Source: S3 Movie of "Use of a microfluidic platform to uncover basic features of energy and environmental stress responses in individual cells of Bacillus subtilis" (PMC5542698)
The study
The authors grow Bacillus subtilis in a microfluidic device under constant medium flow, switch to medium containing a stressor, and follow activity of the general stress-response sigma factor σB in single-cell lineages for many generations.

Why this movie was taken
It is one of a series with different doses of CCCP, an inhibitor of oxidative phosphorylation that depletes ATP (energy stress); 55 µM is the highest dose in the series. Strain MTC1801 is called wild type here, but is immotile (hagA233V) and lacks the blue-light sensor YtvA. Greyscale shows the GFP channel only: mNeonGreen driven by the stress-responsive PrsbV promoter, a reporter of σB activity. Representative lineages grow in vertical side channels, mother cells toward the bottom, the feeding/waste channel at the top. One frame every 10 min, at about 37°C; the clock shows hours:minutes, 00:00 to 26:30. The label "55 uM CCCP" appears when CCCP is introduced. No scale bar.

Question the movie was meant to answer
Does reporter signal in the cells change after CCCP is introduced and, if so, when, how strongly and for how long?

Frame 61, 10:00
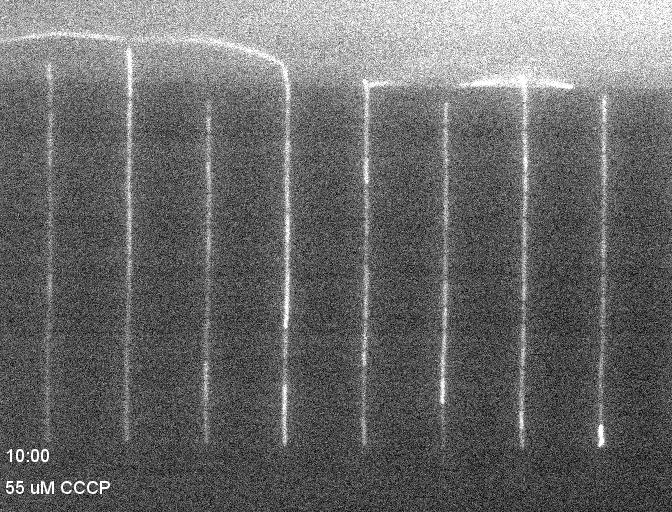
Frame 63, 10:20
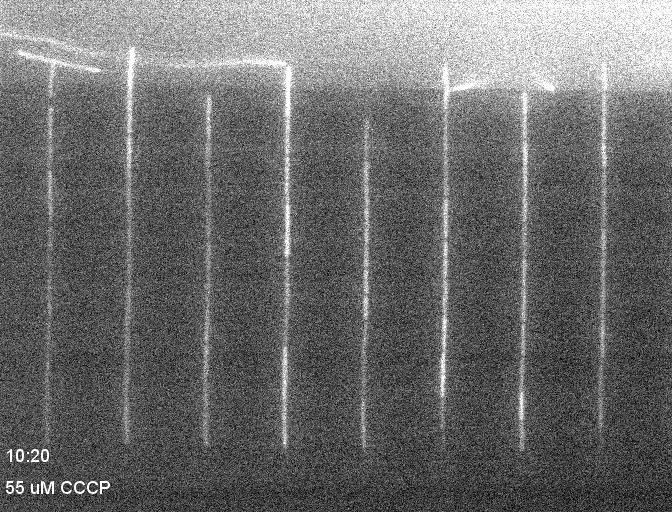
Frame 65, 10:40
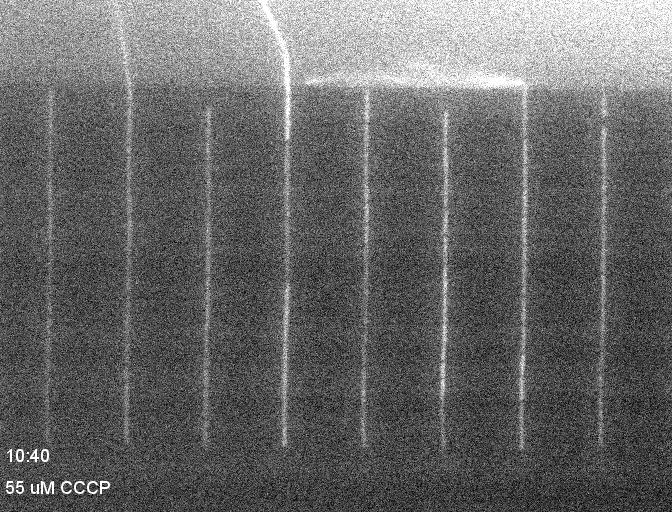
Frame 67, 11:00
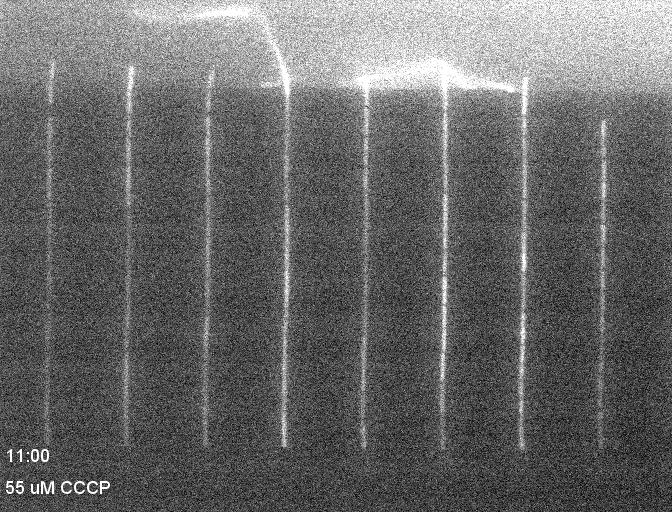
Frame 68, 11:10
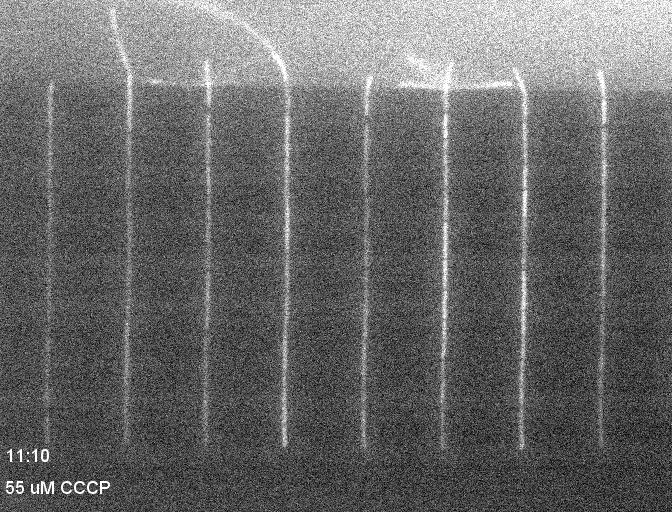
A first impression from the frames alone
The shared σB response repeats twice under constant CCCP, each time with a growth slowdown. Seen: after the first peak at 08:20, PrsbV reporter rises again in all files, peaking near 10:10 and 11:00. Each rise accompanies or follows a drop in outward movement (09:40-10:00 and 10:40-10:50), and loose cells stand still in the feeding channel at 09:40-09:50. Established: σB responds to falling ATP, and slower growth also reduces dilution of stable mNeonGreen. Inference: either brief supply interruptions push CCCP-treated cells over an ATP threshold, or shared energy stress relapses before adaptation. Synchrony across separate channels favours an external trigger over independent intracellular oscillators. If a trigger exists, cells at this dose may be poised so that a small extra energy deficit reactivates σB.

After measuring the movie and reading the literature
Two repeat stress pulses; flow stop suspected
In one run at the highest dose of an energy poison, bacteria in all eight channels switched their stress reporter on twice more as growth nearly stopped, and loose cells parked in the feeding channel at the first repeat suggest, without proving, that a brief stop in medium flow was the trigger.

Bacillus subtilis answers a loss of energy by briefly switching on sigma-B. Under constant 55 uM CCCP this movie shows the answer three times. All 8 of 8 lineages peak at 08:20 and 10:10; the third peak falls at 11:00 in 6 and one frame off in 2. This is one run: none of five other movies opened shows two later peaks, and no second wild-type 55 uM movie exists.

The cause cannot be settled here. There is no pump record, tracer, ATP sensor or deliberate pause, and flow evidence is present for only one of the two repeats.

Growth was measured from how far each column stretches between frames. It fell from 0.29 to 0.07 per 10 min as CCCP arrived, recovered, fell to 0.03 from 09:40, recovered, and fell to 0.10 from 10:40. The dips hold in 7/8, 8/8 and 7/8 lanes at 09:40, 09:50 and 10:40; lane 1 is unclear, and lane 8 is dominated by one stalled cell at the first two times. Less dilution predicts 40 and 32.5 units at the repeats; 68 and 60.5 were seen. I infer renewed synthesis.

At 09:40-09:50, 5 of 6 free objects stayed put, the only such interval among 159 in this movie. A cell chain stands nearly straight in both frames. This points to stopped flow. But at 10:40-10:50 the same test finds nothing, stuck chains in the 40 uM movie bring no second response, persistent objects fill the rsbP movie, and one cell hardly moved while CCCP first arrived. Wall-stuck sick cells, a changed dose, or a shared internal relapse remain possible; the last is predicted in outline by a circuit model. I put flow at about one half for the second pulse and lower for both.

The paper already reports the extra peaks and plots them in Fig 2 and S2A, including all 59 lineages, suggesting a protective broadening. Its smoothed division times do not show the arrests and are even shorter around +100 to +200 min; 100-min averaging would hide short stops. S1 and S11 Figs and S1 Text add nothing on this point. The same laboratory later treated clogs or flow stoppage as grounds to repeat experiments.

So the core finding is published. What is left is a caution: two repeat pulses in one run, each with a growth arrest and one with parked cells, should not be taken as a property of dose until flow is verified.

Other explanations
1) Intrinsic shared relapse near the toxic dose (ringing of circuit or of energy adaptation, set in phase by onset). For: seen only at 55 uM; a circuit model predicts oscillation under strong stress; no parked objects at the third event. Against: growth itself must relapse to near zero; uneven spacing (110 then 50 min); full growth regained between; parked objects at the second event. About 0.3.
2) Change in delivered dose (uneven mixing, a stronger slug, or plain medium then CCCP). For: each event resembles the first onset. Against: nothing visible identifies it. About 0.15; may accompany a flow fault.
3) Reduced dilution only. Predicts 40 and 32.5 AU, not 68 and 60.5. Under 0.05.
4) sigma-B activity itself slows growth. Growth is already back to 0.22-0.26 when synthesis is highest, though maturation lag weakens this. About 0.05.
5) Focus, exposure or display artefact: background stable and cell displacement is independent of brightness. Under 0.02.

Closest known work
PMC5542698 (opened; source), nearest: same movie, same three peaks. Left as new: the frame-resolved growth dips, the synthesis estimate, and the parked cells that question the dose-strategy reading.
PMC9765535 (opened, keyword passages; same method): names cell clogs or medium-flow stoppage as reasons to suspect reporter activity and repeat. Same confound; it does not show such a trace in the passages read and uses environmental stressors.
PMC10431680 (opened, keyword passages; model): single pulse, stochastic pulsing, oscillation, then elevated activity as stress rises; relevant to the intrinsic rival; no growth arrest or flow.
PMC10900884 (opened, keyword passages): fitness effects of transient versus repeated sigma-B responses to environmental stress; no CCCP passage found.
PMC7031267, PMC5207722, PMC5938360: search result only, not opened; abstracts concern biofilm pulsing, circuit design and E. coli growth in mother machines.

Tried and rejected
Dilution alone (rejected). Duplicated frames, saturation, background drift. Parked-object test elsewhere: 0 pairs in 40 uM and 25 uM, one object at 00:50 in DMSO; in delta-rsbP it detects persistent objects from the first frames (list cut at 40 entries, 00:00-06:40), so parked objects alone do not prove a flow stop and the test is uninformative there. In 40 uM, stuck chains lie at the mouths at 09:30-10:30 with no second peak and no demonstrated growth drop: this counts against using stuck cells as a flow indicator. Texture correlation is not specific: 0.38-0.39 also at 16:30 with no shared response. Growth fits without pattern removal gave false near-zero values in 40 uM. Growth in delta-rsbP and DMSO per frame is too weak to judge (r about 0.1), so whether delta-rsbP cells arrest is unknown. It is not known whether the movies shared a pump or run.

